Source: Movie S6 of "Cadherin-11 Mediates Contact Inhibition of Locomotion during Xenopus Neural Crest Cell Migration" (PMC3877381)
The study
The authors test whether the cell-cell adhesion molecule Xenopus cadherin-11 (Xcad-11) has a role in CNC migration and in contact inhibition of locomotion, a response of migrating cells to contact with one another. They use whole embryos, grafts, cultured explants and single cells from Xenopus laevis.

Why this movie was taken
It is one of a series of explant confrontation assays, in which two CNC explants are placed next to each other in vitro and filmed. Green: wildtype explant labelled with the membrane marker GAP43-GFP. Red: explant labelled with GAP43-mcherry and coinjected with Xcad-11 morpholino (Xcad-11-MO), which knocks down Xcad-11. Yellow: area where green and red overlap. Single panel; spinning disc confocal microscope, 10x air objective; one image every 3 min, with the printed clock running from 0 to 3 h 45 min. Scale bar 50 µm.

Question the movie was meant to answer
How do a wildtype and an Xcad-11-MO explant behave when in contact, and does the area of overlap between them change over time?

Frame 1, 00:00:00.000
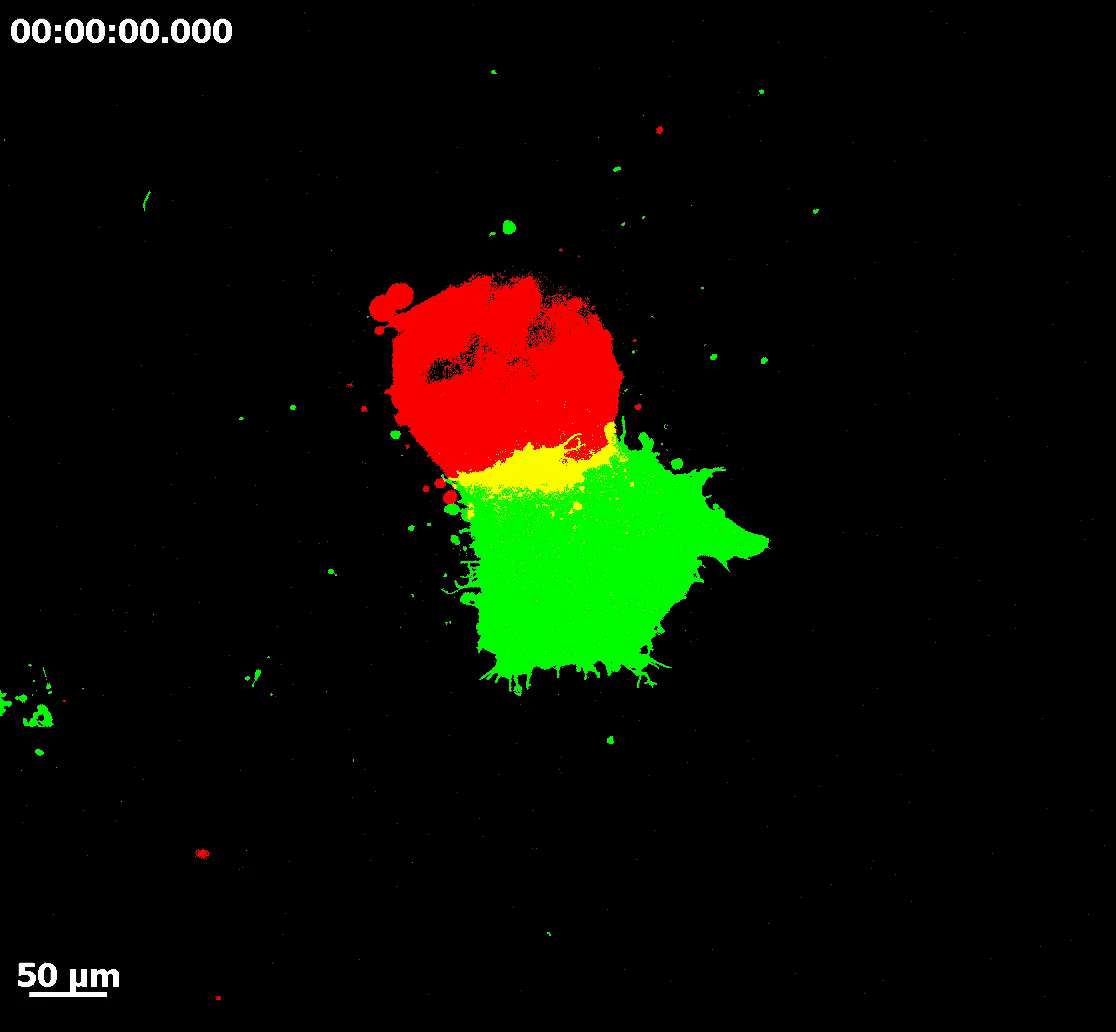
Two clusters of cranial neural crest cells have met on a dish and must now either respect or invade each other's territory. In the embryo, these cells leave the neural tube border as a cohesive mass and later disperse. Earlier work shows that when they collide, they normally collapse the protrusion at the contact, repolarise and move away. This contact inhibition of locomotion needs cell-cell adhesion, through cadherins, and Wnt/PCP signalling, which shifts RhoA and Rac activity at the contact. Here only one partner has been depleted of Xcad-11, so the test is whether a wildtype boundary holds when its neighbour lacks this cadherin.

The explants already touch along a front roughly 100 µm long, and their membrane labels coincide only in a narrow band there, so mixing is limited at the start; at 10x, some of this band may be cells stacked at different heights. The wildtype (GAP43-GFP) cells are spreading, with fine filopodia along their free edges and one broad protrusion reaching away from the contact. The morphant (GAP43-mCherry) explant is rounder and smooth-edged, with a few rounded cells or blebs at its margin, suggesting that it has spread less, though a single frame cannot attribute that to Xcad-11 loss.

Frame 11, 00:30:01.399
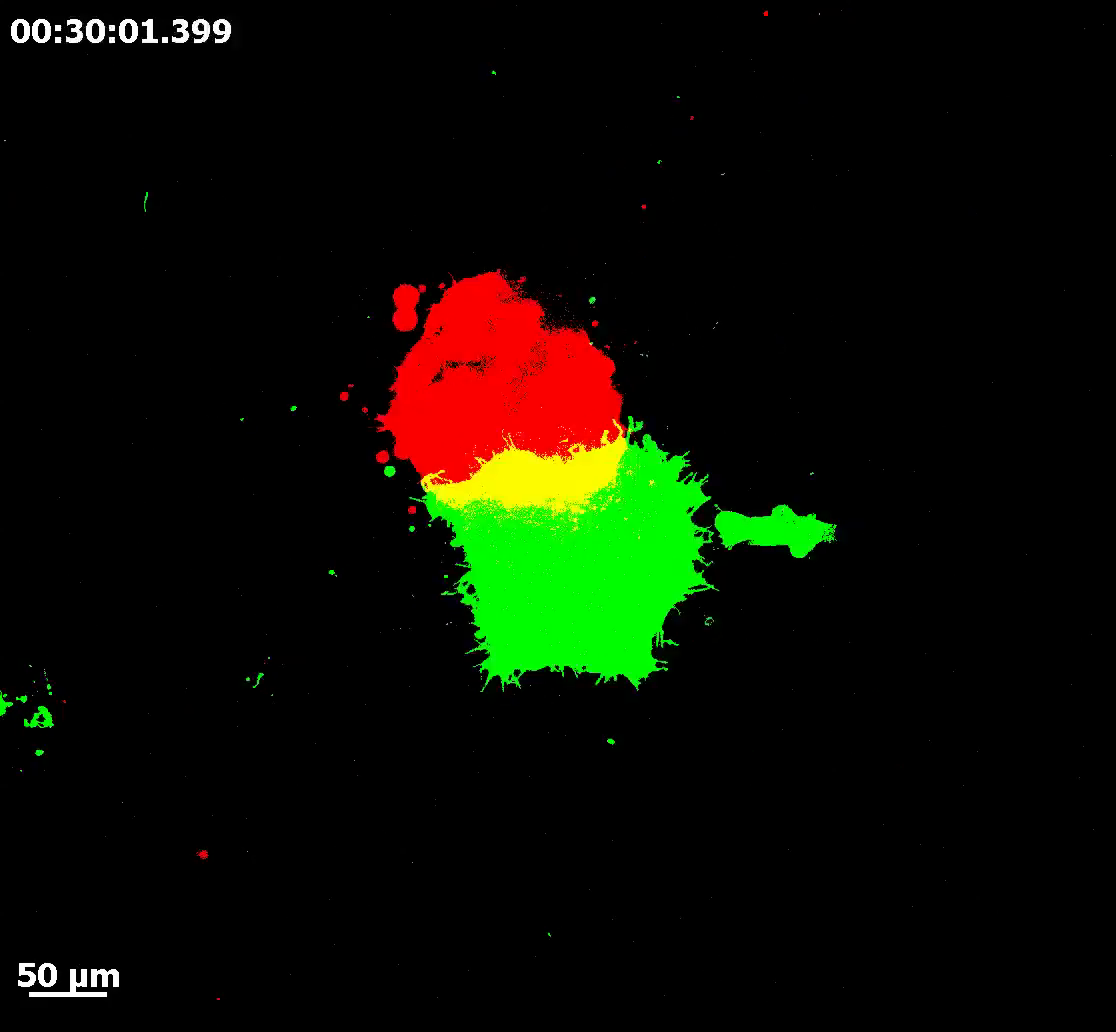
The wildtype explant disperses at its free edge, while the two explants begin to overlap more at their shared front. What I called a broad protrusion is better read as one elongated cell, or a short chain, leaving the mass. Gaps open at its base by about 9 min, and its tip ends roughly 40 µm further out, but fine strands and filopodia still bridge the gap at 30 min, so it remains tethered. Protrusion away from neighbours with adhesions yielding at the rear fits contact inhibition among wildtype cells.

At the heterotypic contact, the overlap band lengthens and thickens, gaining about 70% in area. Most of the gain lies on the wildtype side, suggesting that morphant membrane is advancing over or under wildtype cells, while fine GAP43-GFP projections still reach toward the morphant mass. Neither front has clearly retreated. Weakened repulsion is possible, but so is simple spreading of the thick morphant explant, whose far side has narrowed.

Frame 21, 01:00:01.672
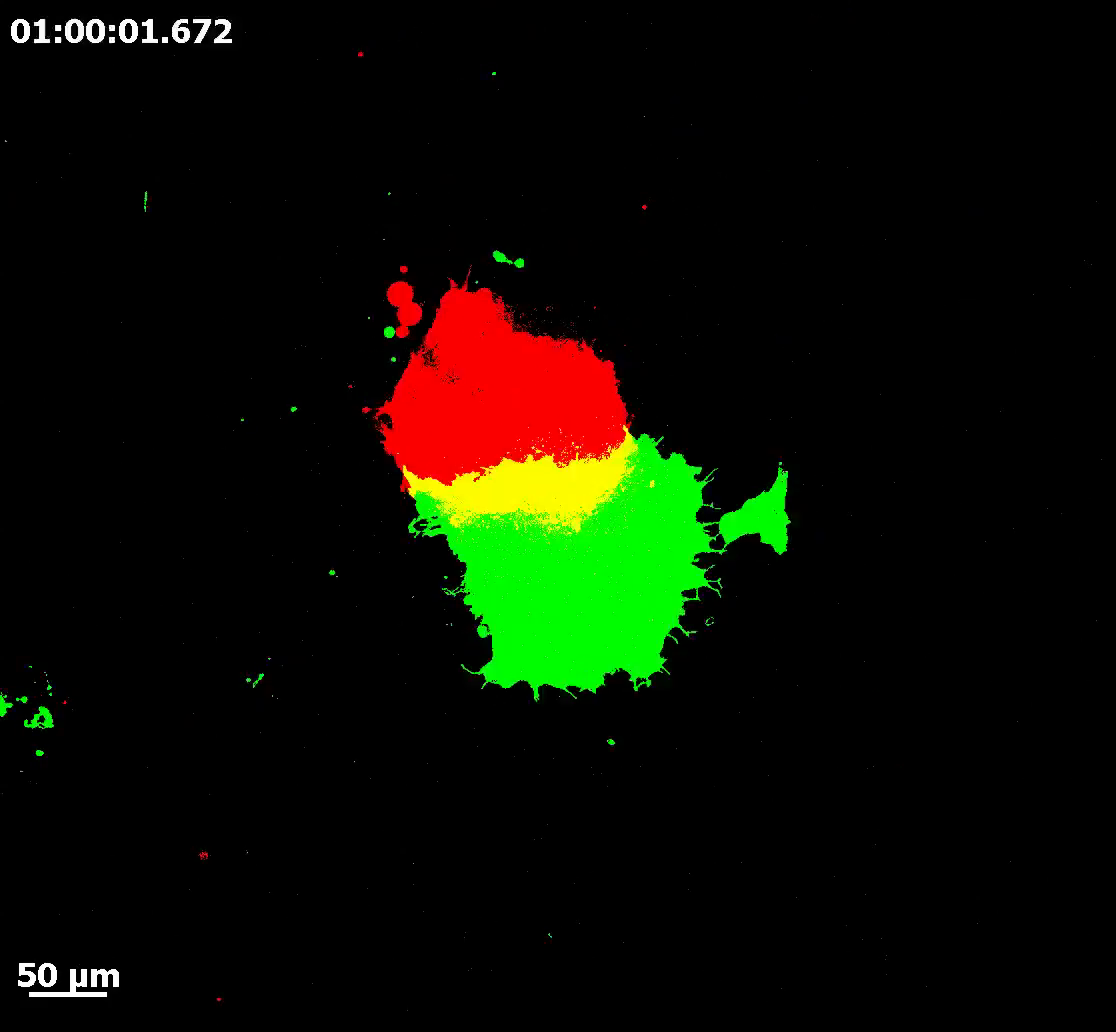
The wildtype and morphant explants stay engaged, and their overlap grows, briefly shrinks, and ends only modestly wider. By 0:45 it has gained about a quarter, as wildtype cells send finger-like GAP43-GFP projections up to about 15 µm over or under morphant cells, mainly near both ends of the front. By 0:51 many of these have shortened and the overlap has lost about a tenth. Such short-lived protrusions fit partial contact inhibition, but ordinary filopodial turnover could produce them too. Over the half hour the GAP43-GFP limit slips back by about 5 µm, while GAP43-mCherry reaches roughly 5 µm further onto the wildtype side. The morphant explant's far side meanwhile narrows to a filopodia-tipped point, as if its cells were shifting toward the contact, though the explant's own rearrangement could do the same. Neither explant pulls away.

The outlying wildtype cell has not escaped: its rear stays beside the explant and thin strands still bridge the gap. Its long leading process shortens by about 30 µm, mostly by 45 min, then a broad fan, probably a Rac-driven lamellipodium, opens on the side facing away from its neighbours. That polarity fits contact inhibition, while residual adhesion probably holds the rear.

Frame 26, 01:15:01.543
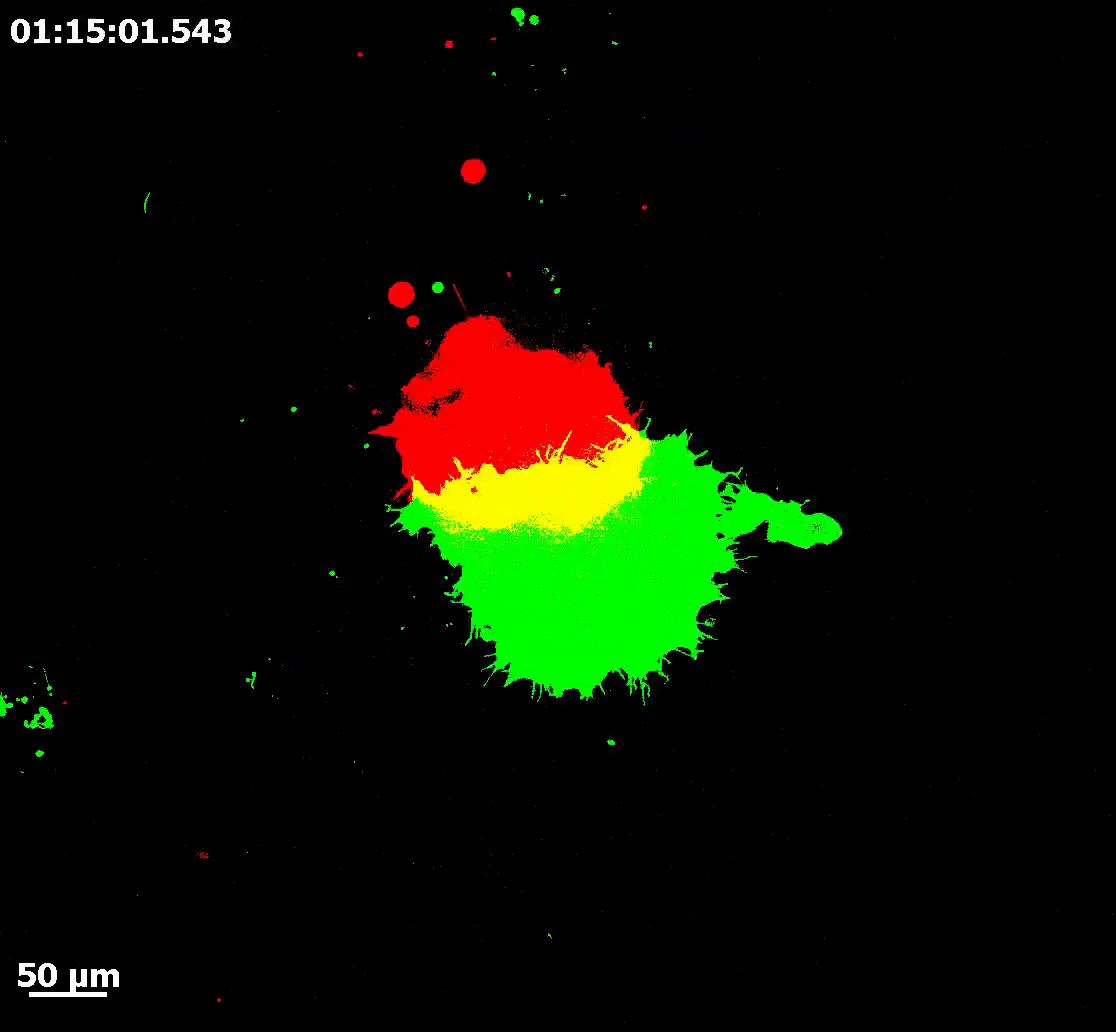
The morphant front advances onto wildtype territory, and the overlap grows by about a quarter, nearly all of it by 1:09. GAP43-mCherry reaches roughly 5-10 µm further over or under wildtype cells, while the main GAP43-GFP limit hardly moves. From about 1:06, fine wildtype projections also extend again across or beneath the morphant cells, and several are present at 1:15, the longest reaching roughly 15-20 µm. If contact inhibition were fully active here, the morphant front should stop or retreat and such protrusions should collapse, so repulsion is probably weak. Exploratory filopodia alone do not show invasion, however, and flattening of the morphant explant could also widen the band.

The morphant explant's far tip draws in by about 20 µm, leaving a thin strand that is probably a retraction fibre. A gap also opens near its lateral edge, consistent with cells rearranging or thinning as the mass shifts toward the contact.

The outlying wildtype cell loses its fan by 1:03, then rebuilds an outward protrusion whose tip ends about 35 µm farther out. The explant's edge advances behind it, and by 1:15 a broader bridge joins them, so the cell is leading a short chain rather than escaping.

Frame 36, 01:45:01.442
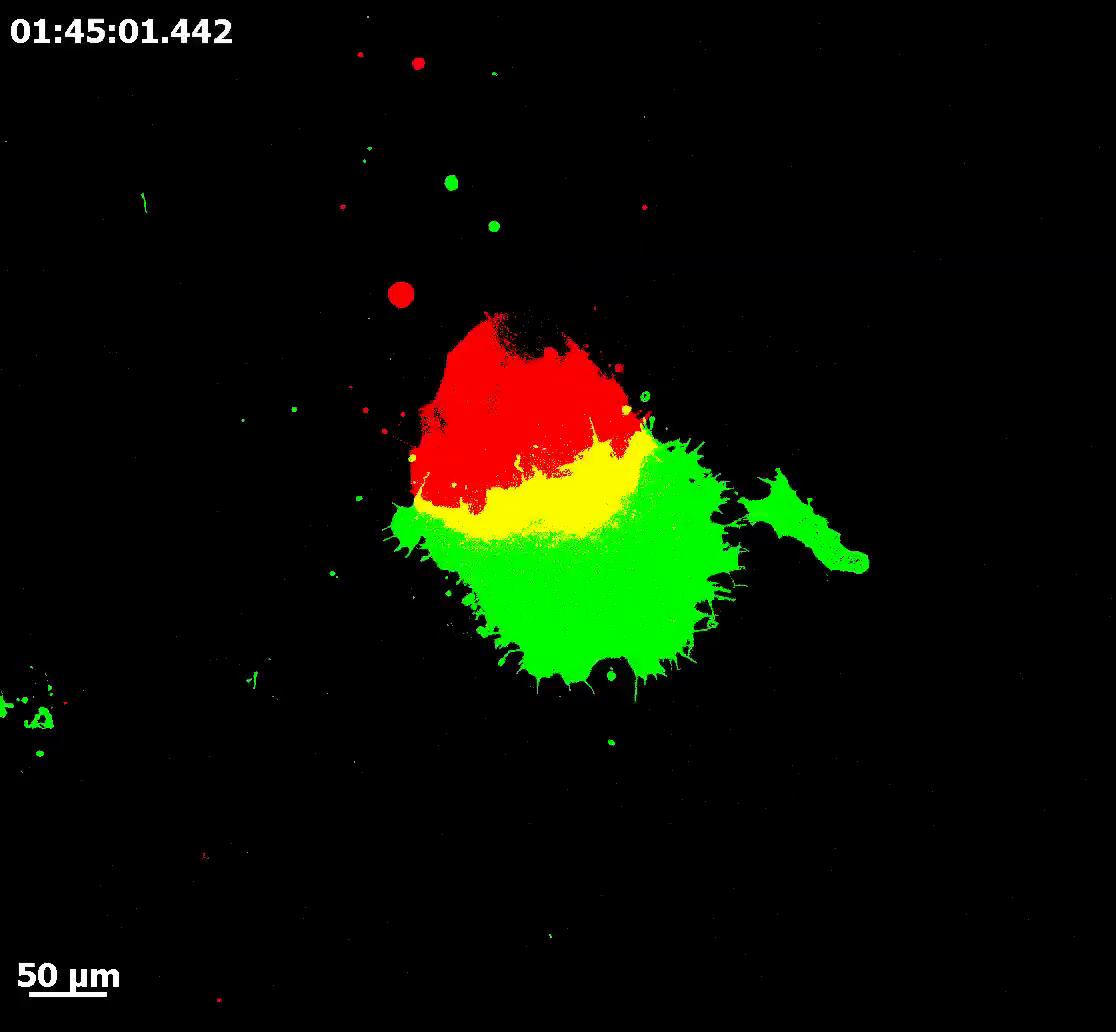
The wildtype cells give up ground along one half of the contact, and the overlap shrinks by about a tenth. Near the end of the front with the wildtype side lobe, the GAP43-GFP limit draws back by about 20 µm, with much of that loss by 1:24. At the other end it roughly holds, and the morphant limit on wildtype territory barely moves. Fine wildtype projections do not disappear as the body of the front retreats: they shorten around 1:18-1:21, but keep turning over along the contact, and a few reach about 20 µm again by 1:42-1:45. Local withdrawal fits residual contact inhibition, yet continued probing of the morphant cells suggests that protrusion is not switched off there. Rearrangement in either explant could also thin the overlap.

The morphant explant bulges sideways until about 1:30, then narrows, shedding small fragments or blebs beside it. Its far edge ends little changed, so its shift toward the contact has stalled.

The outlying wildtype cell loses its broad bridge, shortens by 1:36, then elongates by 1:45, its tip about 25-30 µm beyond its 1:15 position. Detachment now looks nearly complete, perhaps as rear adhesions yield.

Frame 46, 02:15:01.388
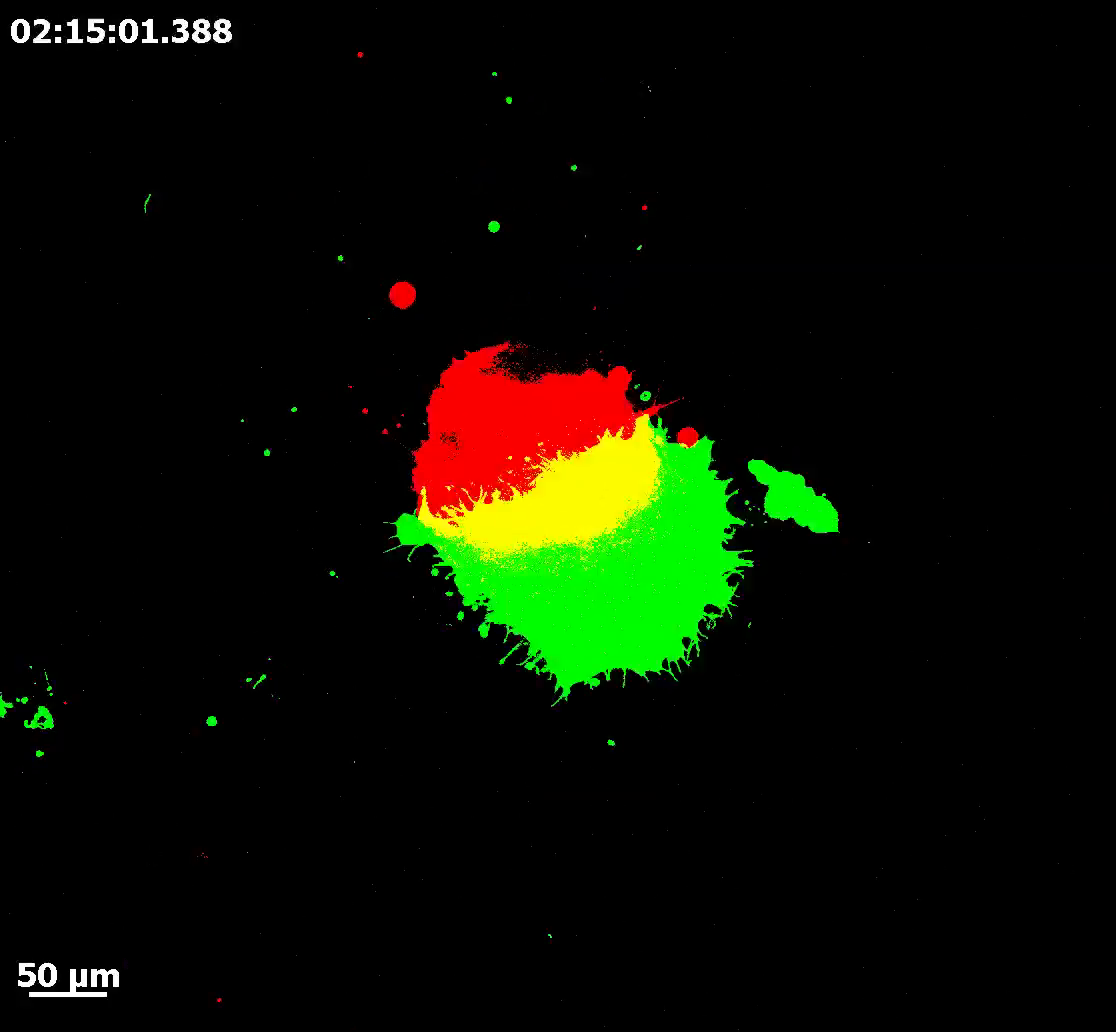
The morphant explant resumes its shift toward the contact, and the overlap widens again, so the stall I described was temporary. Its far edge draws in by about 15-20 µm, while GAP43-mCherry reaches roughly 10 µm further over or under wildtype cells. The morphant mass is therefore translocating as well as spreading, as weak repulsion at the contact would allow, although adhesion or explant flattening could also contribute.

Wildtype cells change shape along the contact more than they advance. A bulge onto morphant territory sharpens around 1:51-1:54, then merges into a smoother front, and by 2:15 short GAP43-GFP projections line the end where wildtype cells had retreated. Protrusion there has resumed, without a broad recovery of lost ground.

The outlying wildtype cell loses its visible rear strands by 1:54, but does not run away: after 2:00 its leading process retracts by about 30 µm. Detachment alone evidently does not sustain outward polarity, perhaps because directional contact cues have faded.

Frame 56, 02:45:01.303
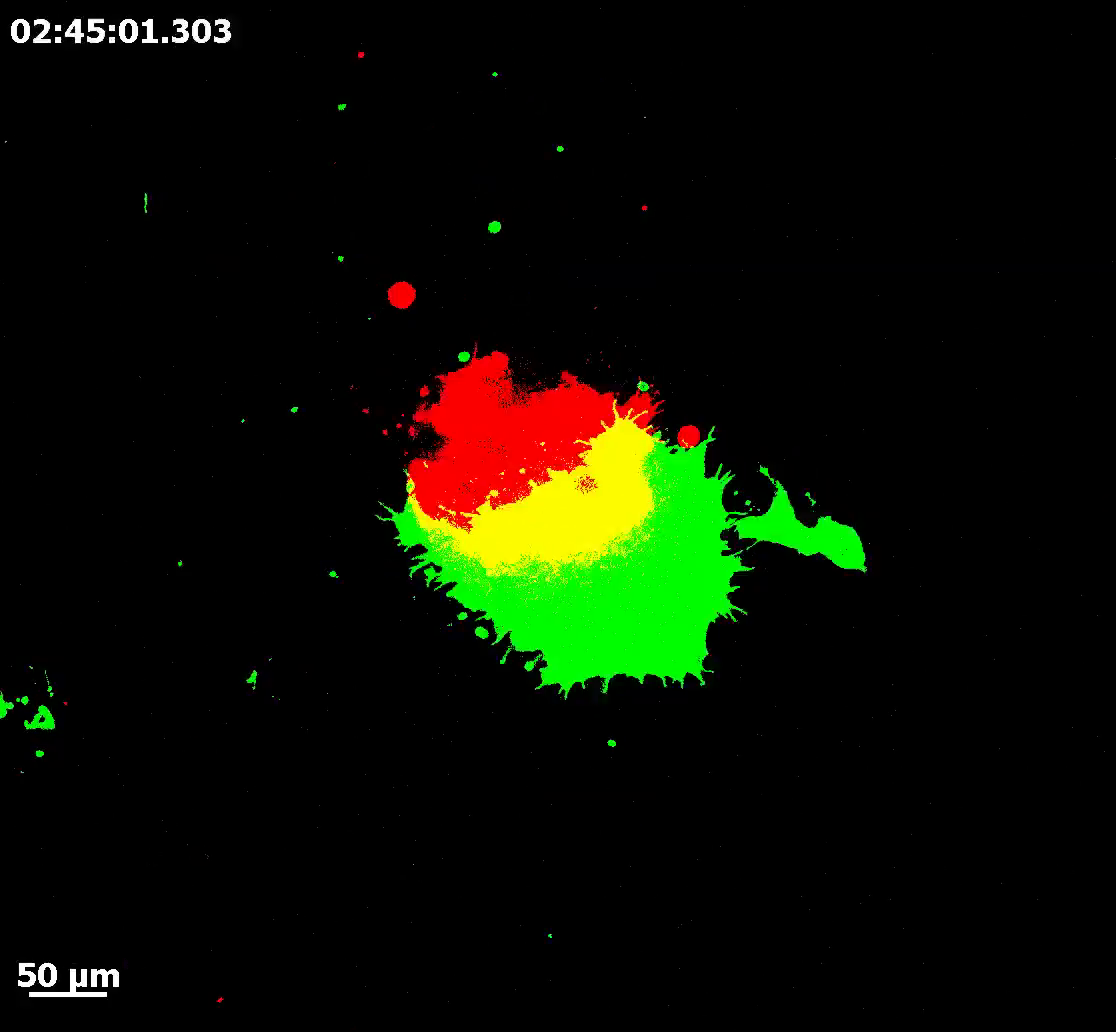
The two explants interpenetrate further as morphant membrane advances all along the contact, while wildtype cells gain at one end and lose a little mid-front. GAP43-mCherry reaches roughly 20 µm further over or under wildtype cells mid-front and about 10 µm elsewhere. Toward the outlying cell, a wildtype lobe ends about 10-15 µm deeper on the morphant side, with filopodia leading. Mid-front the GAP43-GFP limit slips back by 5-10 µm; at the opposite end it dips by about 10 µm around 2:30, then largely recovers, without rebuilding the ground lost earlier. Overlap gains about 14% in all. Sustained mutual overlap fits weak repulsion, but local withdrawal argues against its complete absence.

Within the morphant explant, a gap near the lateral edge enlarges and breaks open by 2:45, leaving a ragged margin. Cells there are probably separating or thinning, although cell damage is possible.

The outlying wildtype cell extends both ways: its outward tip gains about 25-30 µm, while from 2:36 its rear branches and reaches back until it appears to touch the explant. It may be responding to co-attraction, which in Xenopus neural crest depends on C3a [PMC3272547], so my idea of faded cues was incomplete.

